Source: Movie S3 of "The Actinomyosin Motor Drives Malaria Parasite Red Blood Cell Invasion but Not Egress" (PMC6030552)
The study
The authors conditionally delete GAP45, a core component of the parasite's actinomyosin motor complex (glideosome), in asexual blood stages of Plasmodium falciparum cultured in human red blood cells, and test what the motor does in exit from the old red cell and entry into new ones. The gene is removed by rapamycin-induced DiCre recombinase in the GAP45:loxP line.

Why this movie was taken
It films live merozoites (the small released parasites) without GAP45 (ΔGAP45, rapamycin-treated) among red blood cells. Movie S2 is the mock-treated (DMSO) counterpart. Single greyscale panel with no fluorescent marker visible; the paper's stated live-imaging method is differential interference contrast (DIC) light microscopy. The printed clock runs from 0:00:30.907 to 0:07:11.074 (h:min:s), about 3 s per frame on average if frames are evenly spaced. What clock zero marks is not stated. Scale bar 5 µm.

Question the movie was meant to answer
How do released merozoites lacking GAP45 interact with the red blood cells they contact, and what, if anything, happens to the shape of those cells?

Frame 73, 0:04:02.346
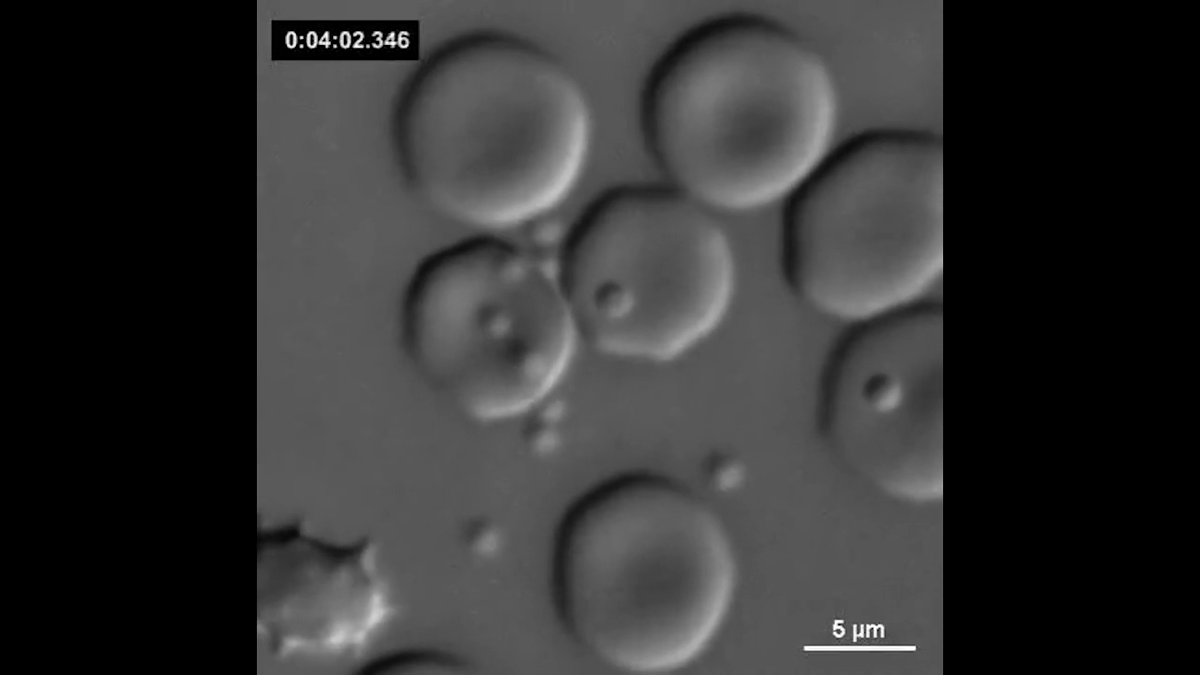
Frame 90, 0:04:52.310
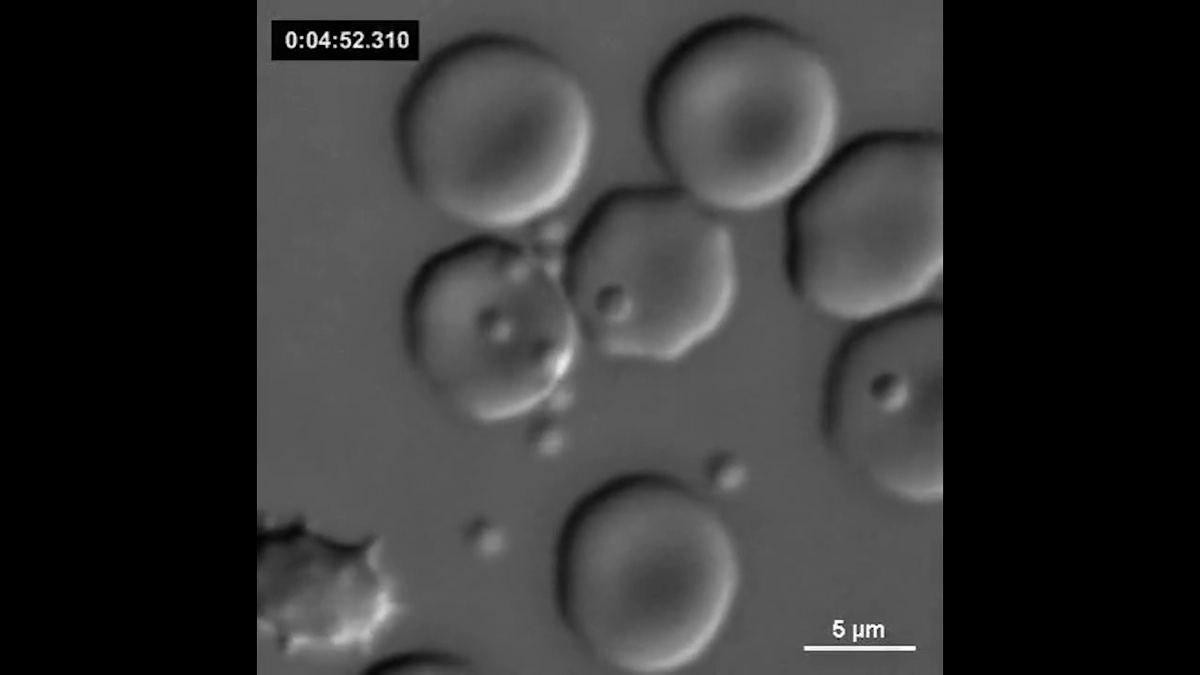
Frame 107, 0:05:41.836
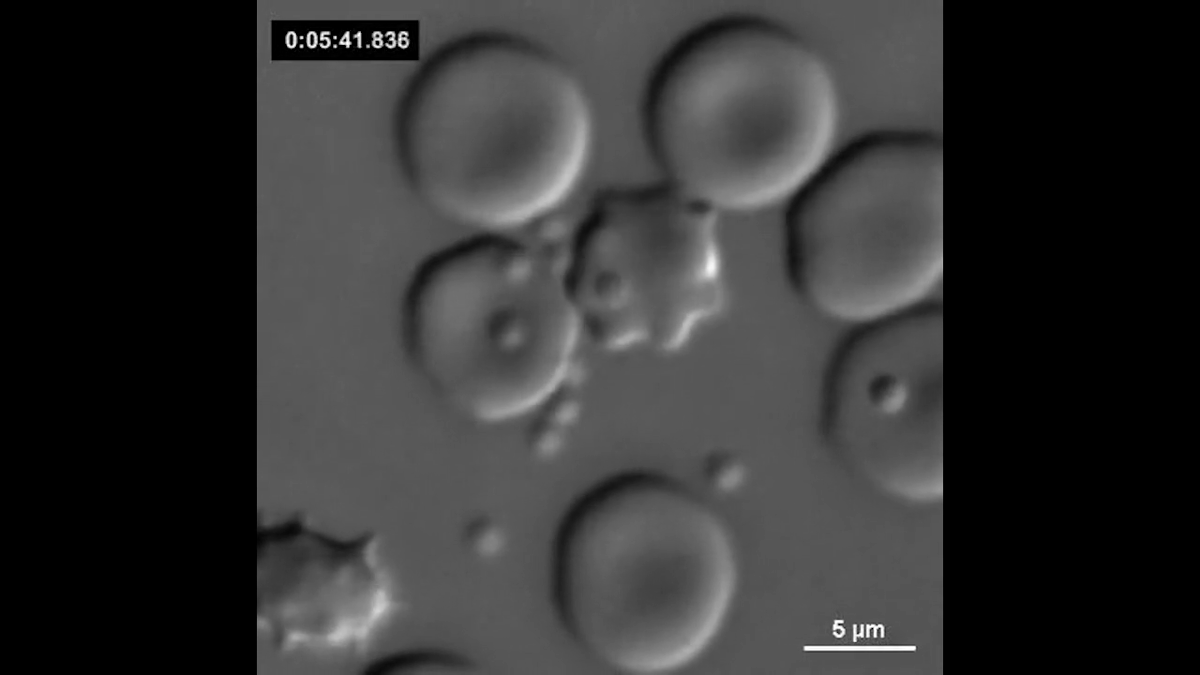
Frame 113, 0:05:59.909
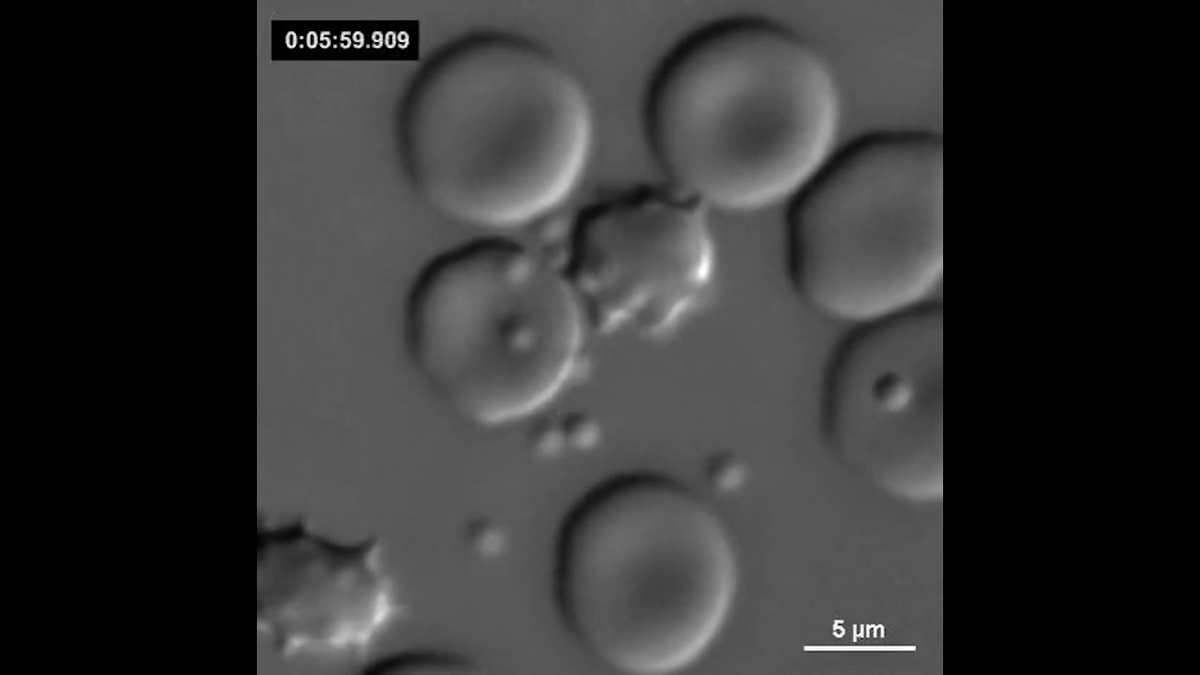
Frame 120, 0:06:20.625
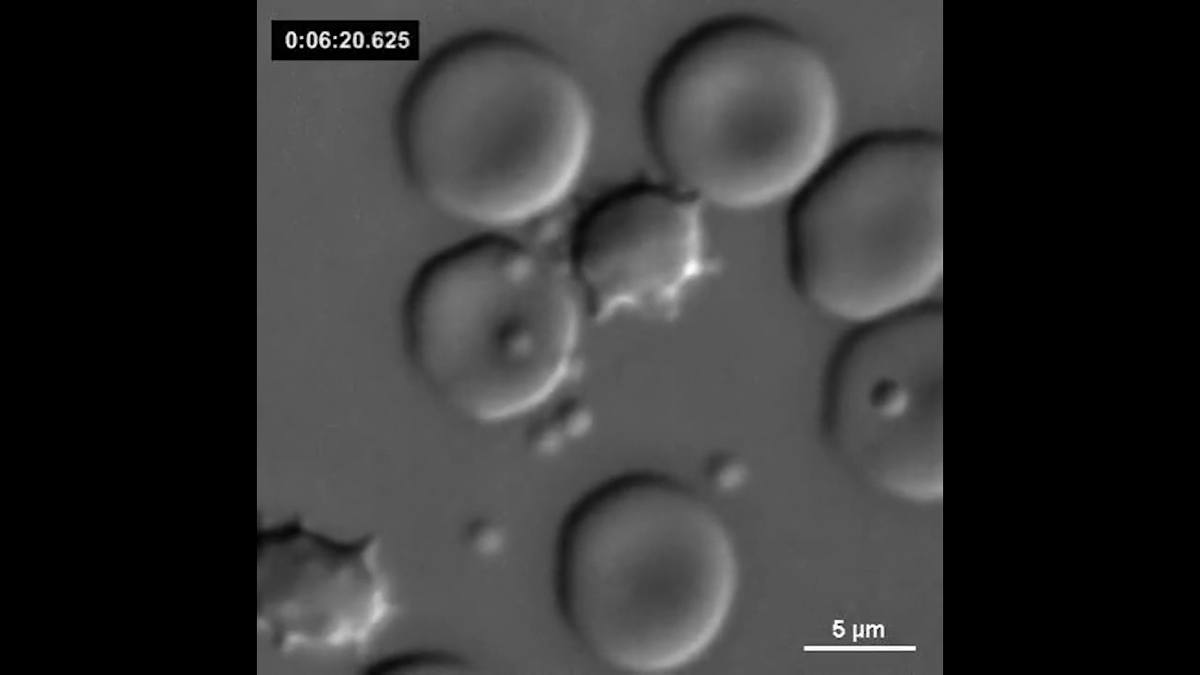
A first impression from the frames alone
A mobile merozoite reaches the rim facing the responder just as its shape change begins. Seen: a merozoite creeping across the formerly elongated cell reaches its rim at about frames 82-89 (4:29-4:49). This is roughly 1.5 µm from the responder's lower-left corner, and the bright edge lasts to about 5:01. The responder's outline becomes more angular over about 4:38-4:52, and its adjacent lower margin then hollows. By frame 97 the bright edge has gone and a body lies outside the rim in the cleft. Inference: this late arrival could be the real trigger, by a brief touch or secretion at close range. Latency would then be tens of seconds, rather than the four minutes implied by the long-attached face parasite. Direct contact with the responder is not resolved, and the timing may be coincidence.

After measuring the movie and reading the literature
A returning merozoite, trigger not established
A malaria parasite lacking part of its motor reaches the edge of one red cell at about the moment the next red cell starts to crumple, but the same parasite had been there before, at least as close, without being followed by crumpling, so this single event cannot show that it was the trigger.

Whether this merozoite triggered its neighbour's crumpling cannot be told from the movie: contact, calcium and secretion were not recorded, there is one event, and the order of arrival and onset is unresolved.

What is seen. Movie S3 shows parasites lacking GAP45 among red cells, one of which becomes spiky (echinocytosis). A merozoite on the adjoining cell lies about 2.2 µm from the responder's corner at frames 78-81, merges with the rim at frame 82 (4:29), and brightens it most at frames 90-92, about 1.4 µm from the corner. A body lies outside the rim from frames 97-98.

This is a return, not a first arrival. Traced back without a gap, the same body sat at this rim at frames 25-36, averaging 1.1 µm from the corner, then withdrew to about 2.9 µm. Of its two visits, one coincided with the responder's change. After the first, the outline contrast rose briefly at frames 43-54 and fell back; drift and focus change then probably explain this, but a small transient response is not excluded.

Timing favours neither side. Onset fits run from 261 to 270 s depending on the baseline, and arrival at 269 s lies within the interval of all 15. A strict threshold is crossed 17-26 s after arrival; a gentle-start fit puts onset before it. My initial impression that the change came first did not survive. None of two control cells changes, so the late shape change is real.

What is inferred. I favour a parasite on the responder's own surface, most plausibly the one held on its face from frame 23 at the latest. Two facts count against it: only one of three cells with a face-held parasite crumpled, and the delay would approach three minutes, against tens of seconds in published work. Against the wanderer, its own host cell, which it touched for over three minutes, also stayed smooth. The mock-treated movie has one cell that crumples soon after a late direct landing, which shows late arrivals can precede crumpling but not across a gap.

The source paper reports echinocytosis in 8 of 21 egress events without assigning a trigger in the passages read; Figs 4 and 5 give no time course. The nearest paper opened, PMC4344246, already reports that motor-inhibited merozoites detach and contact further cells before triggering one. Only action across the cleft would be new, and it is untested. Three-dimensional calcium and secretion imaging over many events would decide.

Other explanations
1. Returning merozoite triggers by brief touch or secretion: about 17%. For: coincidence with onset in 1 event. Against: 1 of 2 visits had no echinocytosis; contact unresolved; no case across a gap found in the papers opened.
2. Transient earlier contact: many merozoites touched the responder at frames 1-24: about 12%. Against: longer delay still.
3. One of the three merozoites fixed in the upper cleft beside the responder: about 10%. Against: nothing seen to change in them at onset.
4. Crenation independent of parasites (a spiky cell is present from the start): about 8%. Against: 0 of 2 measured control cells change.
5. Imaging artefact as the cause of the late change: rejected, since controls stay flat and the cell goes on to full echinocytosis. Remaining few per cent: other causes.

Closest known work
Nearest: PMC4344246 (opened by passages). Cytochalasin D-treated merozoites do not invade but trigger echinocytosis; they tend to detach and contact further cells before triggering one, with similar timing once a cell is chosen. Same: motor-impaired parasites change contacts before a trigger. Differs: drug, direct contact, population data.
PMC7644091 (opened by passages): MyoA-knockout merozoites attach without deformation; attempts are defined by attachment that triggers echinocytosis. Differs: a neighbour acting across a cleft is not considered.
PMC6030552, source. PMC10269477 opened, no match for 'echinocyt'.
Left as new: only the unproven suggestion that a parasite seated on a neighbouring cell could act across the cleft.

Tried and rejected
My first fit (259-265 s) suggested onset before arrival; it depended on a baseline that included the frame 56-63 dip and did not hold with later baselines, so I dropped that claim. Ridge tracking was contaminated near the corner. Local image difference near the corner is confounded by the moving body, and that script stopped on its controls. Template tracking fails after frame 81, so rim brightness was used. Mean-square displacement of the wanderer reaches about 2.0 µm² at 24 frames against 0.01-0.03 for stationary merozoites: net travel, but diffusion, host-cell spreading and active motion cannot be separated, so gliding is not claimed.

